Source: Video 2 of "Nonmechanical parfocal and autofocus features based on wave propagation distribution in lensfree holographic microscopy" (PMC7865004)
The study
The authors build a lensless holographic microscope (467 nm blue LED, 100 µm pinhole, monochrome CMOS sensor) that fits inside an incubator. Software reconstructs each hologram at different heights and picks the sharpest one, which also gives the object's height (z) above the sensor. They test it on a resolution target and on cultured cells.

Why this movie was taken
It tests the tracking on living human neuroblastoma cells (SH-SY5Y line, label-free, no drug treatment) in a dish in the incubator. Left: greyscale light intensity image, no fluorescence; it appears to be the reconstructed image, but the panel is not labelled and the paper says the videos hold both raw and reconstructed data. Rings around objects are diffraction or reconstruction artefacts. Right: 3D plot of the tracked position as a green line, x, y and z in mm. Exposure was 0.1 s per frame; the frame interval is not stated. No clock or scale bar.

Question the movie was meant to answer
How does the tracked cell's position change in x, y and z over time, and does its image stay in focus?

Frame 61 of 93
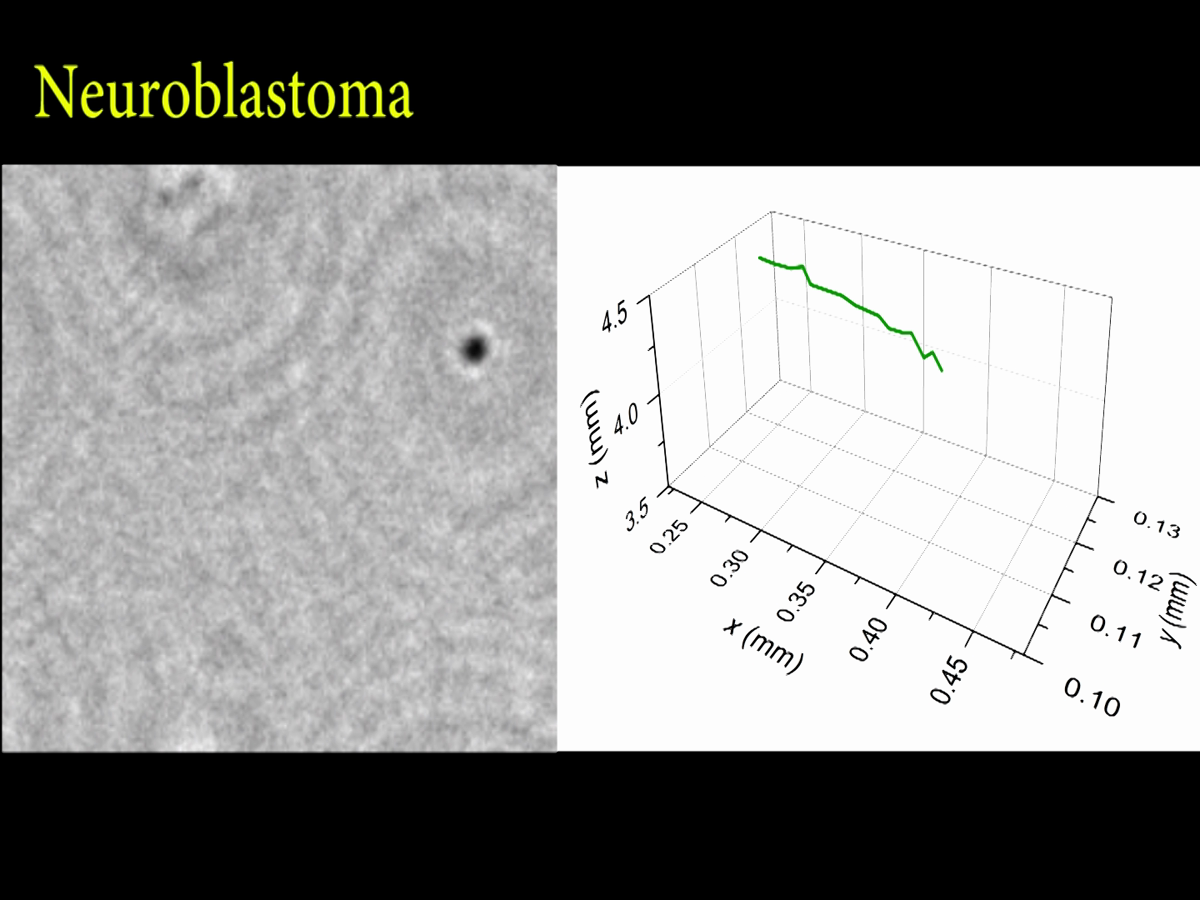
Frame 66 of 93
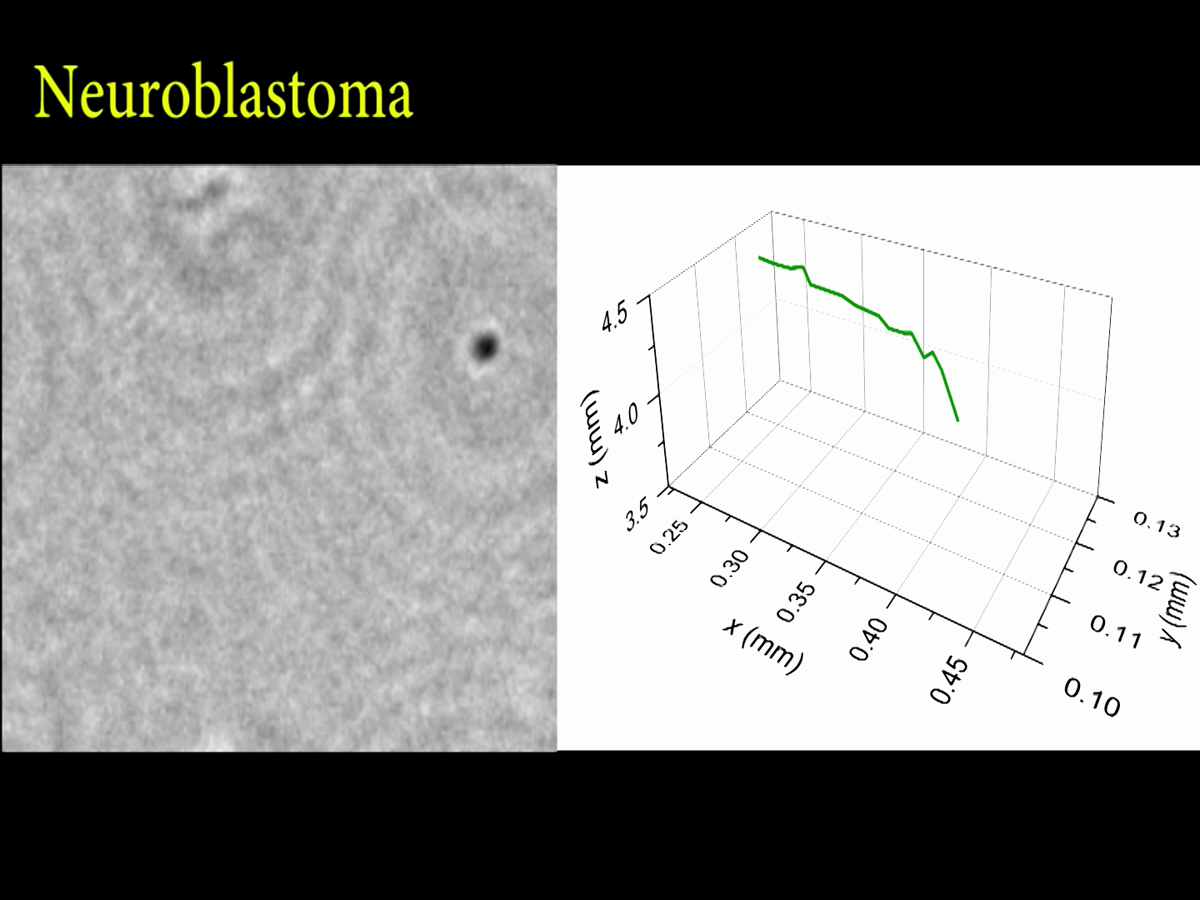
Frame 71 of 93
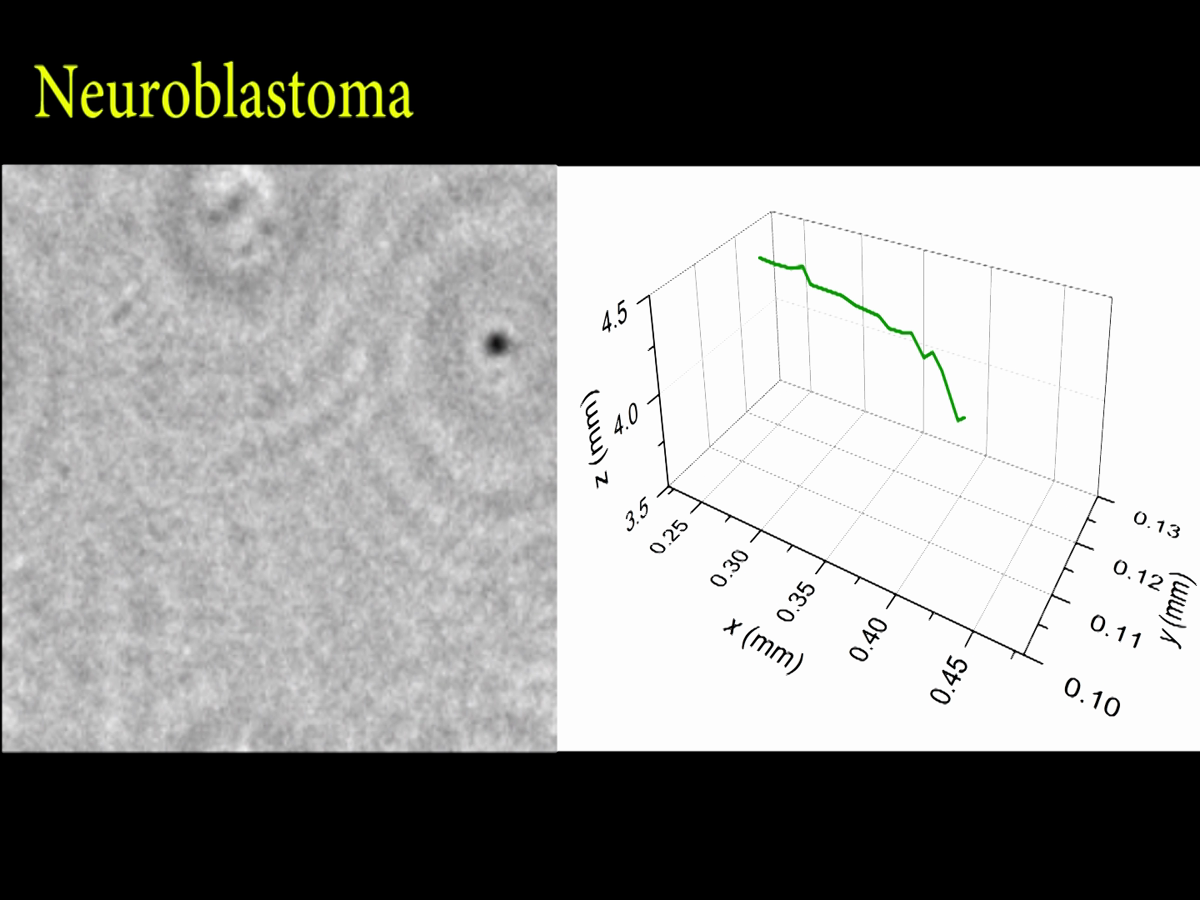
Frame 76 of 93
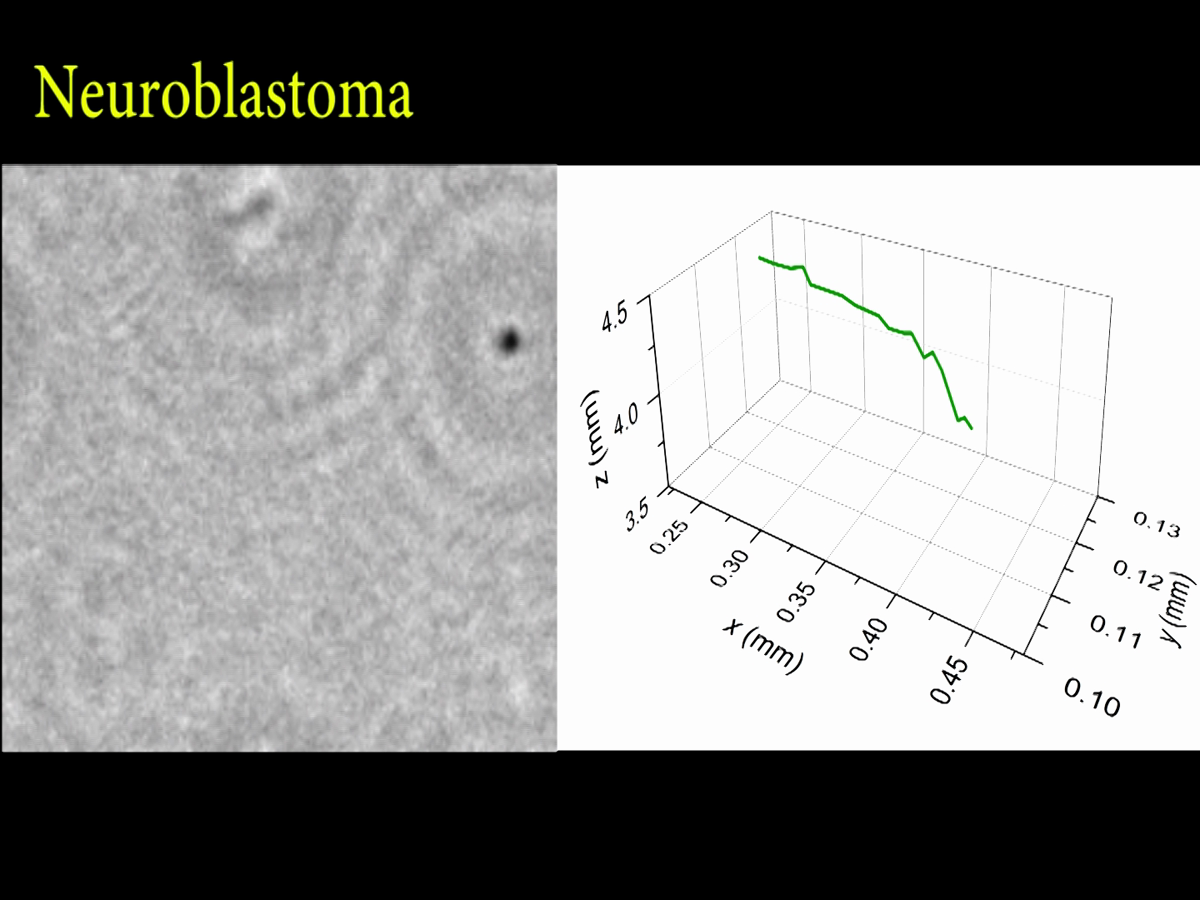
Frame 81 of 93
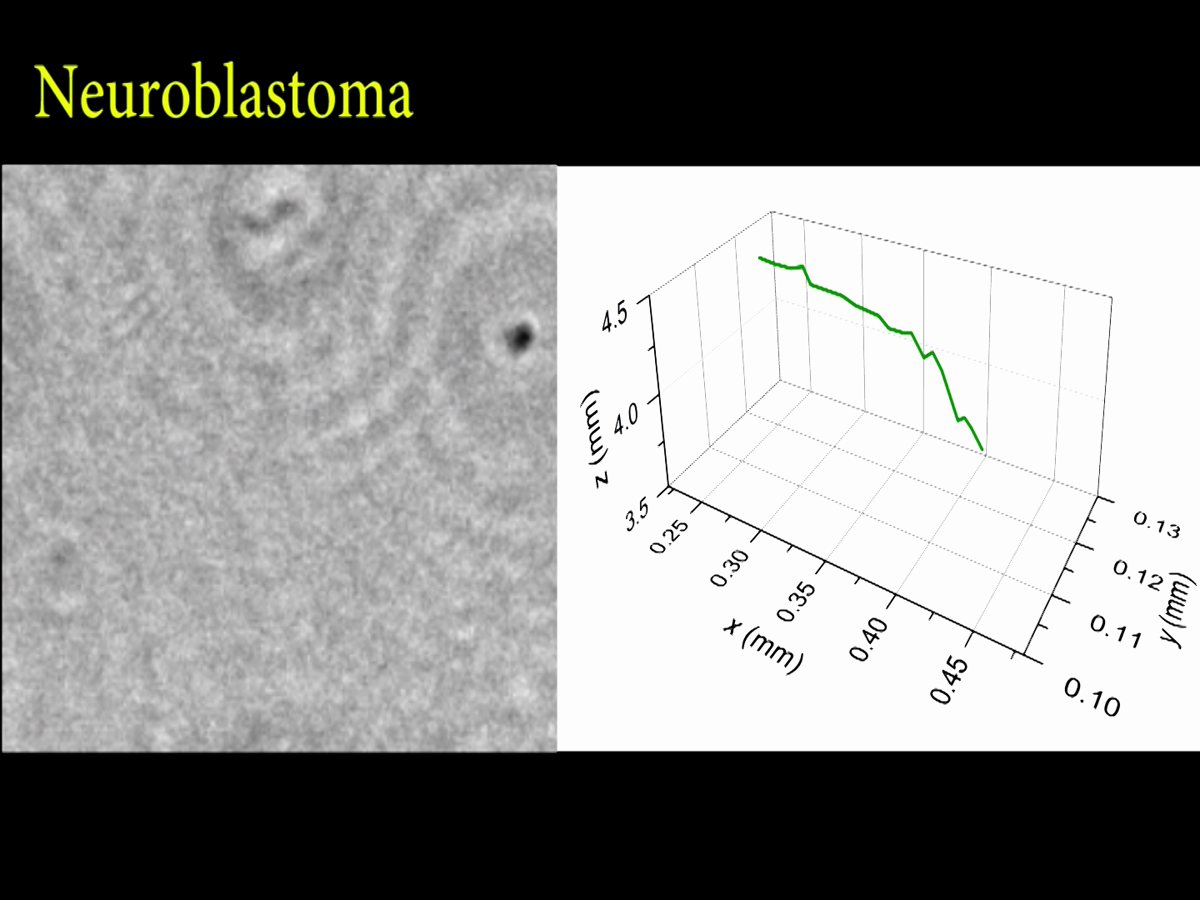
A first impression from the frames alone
The cell's measured height changes from level to falling in large steps, and longer gaps between measurements cannot explain this. Seen: through about frame 61 the measured height is level within a few tens of micrometres. It then falls steeply at frames 66, 85 and 90, with partial recovery at 71 and reversal at 92. My notes kept 'a longer interval' as one explanation, but a longer interval should also lengthen every sideways step, as at frame 36, where cell and neighbour both took doubled steps. In the image matching the frame 66 drop (frame 71), the cell moves about 9 µm and the neighbour about 19 µm, both ordinary; the same holds at frames 86 and 92. Established: gravity gives a suspended cell a nearly constant sinking speed, so weight alone should not produce a level phase followed by abrupt falls. Inference: two explanations remain. The cell may have entered locally descending medium, or autofocus may be failing as its ring pattern is cut off by the field edge and overlapped by the neighbour's rings. The slight tightening of the cell's rings at frames 71 and 92 favours some real descent; the reversal at frame 92 favours focus error.

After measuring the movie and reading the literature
Cell's apparent dive coincides with leaving the picture
One cell's computed height is level and then drops in abrupt steps, but the drops come as it reaches the border of the small image; simulations show that this border can fake a fall of 0.2-0.3 mm, yet not the first step, the full depth or the rebound, so real sinking and focus error cannot be told apart.

The question is whether one drifting neuroblastoma cell suddenly sank, or whether the software lost its height. It cannot be settled here: the raw holograms are not available, and my main test only partly supports the focus-error reading.

What is seen. The authors' Fig. 5a plots height against seconds: about 4.3 mm for two seconds, a step to 4.15, partial recovery, a plunge to 3.86 and a rebound. The movie's 3D line, anchored to that starting height, gives the same steps. Sideways motion of cell and neighbour stays ordinary, so longer gaps between measurements are excluded, as the first reader argued. One correction: the line runs one measurement ahead of the image. Two of 21 points, the deepest and the rebound, have no picture; the cell was then, by extrapolation, at or over the panel's border.

Why the border matters. The cell's rings reappear at the opposite side of the panel in 14 of 14 images from frame 34 on, as when a cropped hologram is processed with a periodic Fourier transform. If the focus search used the same crop, which I infer, heights near the border are unsafe. Of 24 simulated cells held at constant height on the measured path, 18 show a false fall of at least 0.2 mm at the deepest point; with the crop centred on the cell, 0 of 24 do. Cropping four real early panels lowers the focus in 4 of 4 at 5 µm from the border, but in 1 of 4 at 12 µm.

What goes against it. In the same simulations the first step appears in 0 of 24, a 0.4 mm depth in 1, and fall plus rebound in 2. Cells simulated with the published heights give the first step in 21 of 24. The twin-image rings tighten by about 5% at the first step and 9% at the last image, nearer to a real fall than to focus error alone, although ring sectors disagree and simulated neighbour rings blur the distinction. The other tracked cell, an alga closer to the sensor, shows no plunge at borders, though smaller errors are expected there.

Mechanism remains untested. Implied speeds near 1 mm/s down and more upward, with 60-75 µm/s sideways, make a wholly real trace implausible; gravity is far too slow, and nothing shows active diving. A mixture, real descent or neighbour interference first and border error late, fits best. The paper already plots the trace and calls it a diving motion; that reading is unsafe for its last three or four points. Reprocessing full-width raw holograms would decide.

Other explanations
(a) Some real descent, carried by moving medium: about 40%. For: a simulated cell given the published heights, processed with the same crop, returns the first drop in 21 of 24 and fall plus rebound in 17 of 24 (partly by construction); this shows that the method would have recorded a real fall. Twin-image ring scale falls 4.6% at image 71 and 8.8% at the last image (correlation with trace 0.91); predicted 1.6% and 4.0% if only the focus setting fell, 3.8% and 8.3% if the cell fell. Against: sectors range 1.3-7.2% and 6.6-10.7%; ring scale also varies 1.5-2% when the trace is flat; with a simulated neighbour the two cases are 0.972±0.015 against 0.956±0.017 at image 71 and 0.953±0.012 against 0.935±0.011 at the last, so not cleanly separable. Implied speeds are about 1 mm/s down and 1.7 mm/s up against 60-75 µm/s sideways, implausible for steady flow (inference). (b) Neighbour's rings disturbing focus, for the first drop: possible, not tested with the real neighbour. (c) Focus switching to another object once the cell has left, for the rebound: possible, untested. (d) Gravity alone: rejected, estimate 5-10 µm/s. (e) Active diving: under 3%; a single cell, with the neighbour drifting the same way. (f) Longer intervals: rejected. (g) Pure plotting effect: rejected, Fig. 5a gives z directly.

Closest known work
PMC7865004 (opened): the same cell and trace, read as diving; the border is not considered. Nearest other paper opened: PMC6427468 (passages), lensfree LED microscope with SH-SY5Y and P. minimum, 7 fps tracking, reconstruction onto a single plane, hence no height trace and no edge test. PMC9334364 and PMC13165966: search openings only, not opened. What is left as new is only a caution about this one trace: FFT wraparound in the panel, coincidence of drops with the border, and a simulated false fall. Loss of axial accuracy with truncated fringes is, from general knowledge, a standard holography issue; my searches did not find it applied to this trace.

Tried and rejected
My first draft gave 75% to border error for the plunge and rebound; the 24-cell test did not reproduce the rebound or full depth, so this was lowered. Refocusing the displayed intensity gave tolerance but no sign of the error (a check printed nothing). Opposite y sign in the camera fit gave implausible z. First ring fit used 0.75 µm/px; later 0.84, calibrated by assuming ring scale = 2z early on; ratios are unaffected. Loss of the right half does not bias ring scale much in early images. All simulations return heights about 0.15 mm above the true value, so only changes are used. Skewness in the cropped-panel test was noisier: lower at 5 µm in 4 of 4, outside in 3 of 4. Video 3 tracking failed.

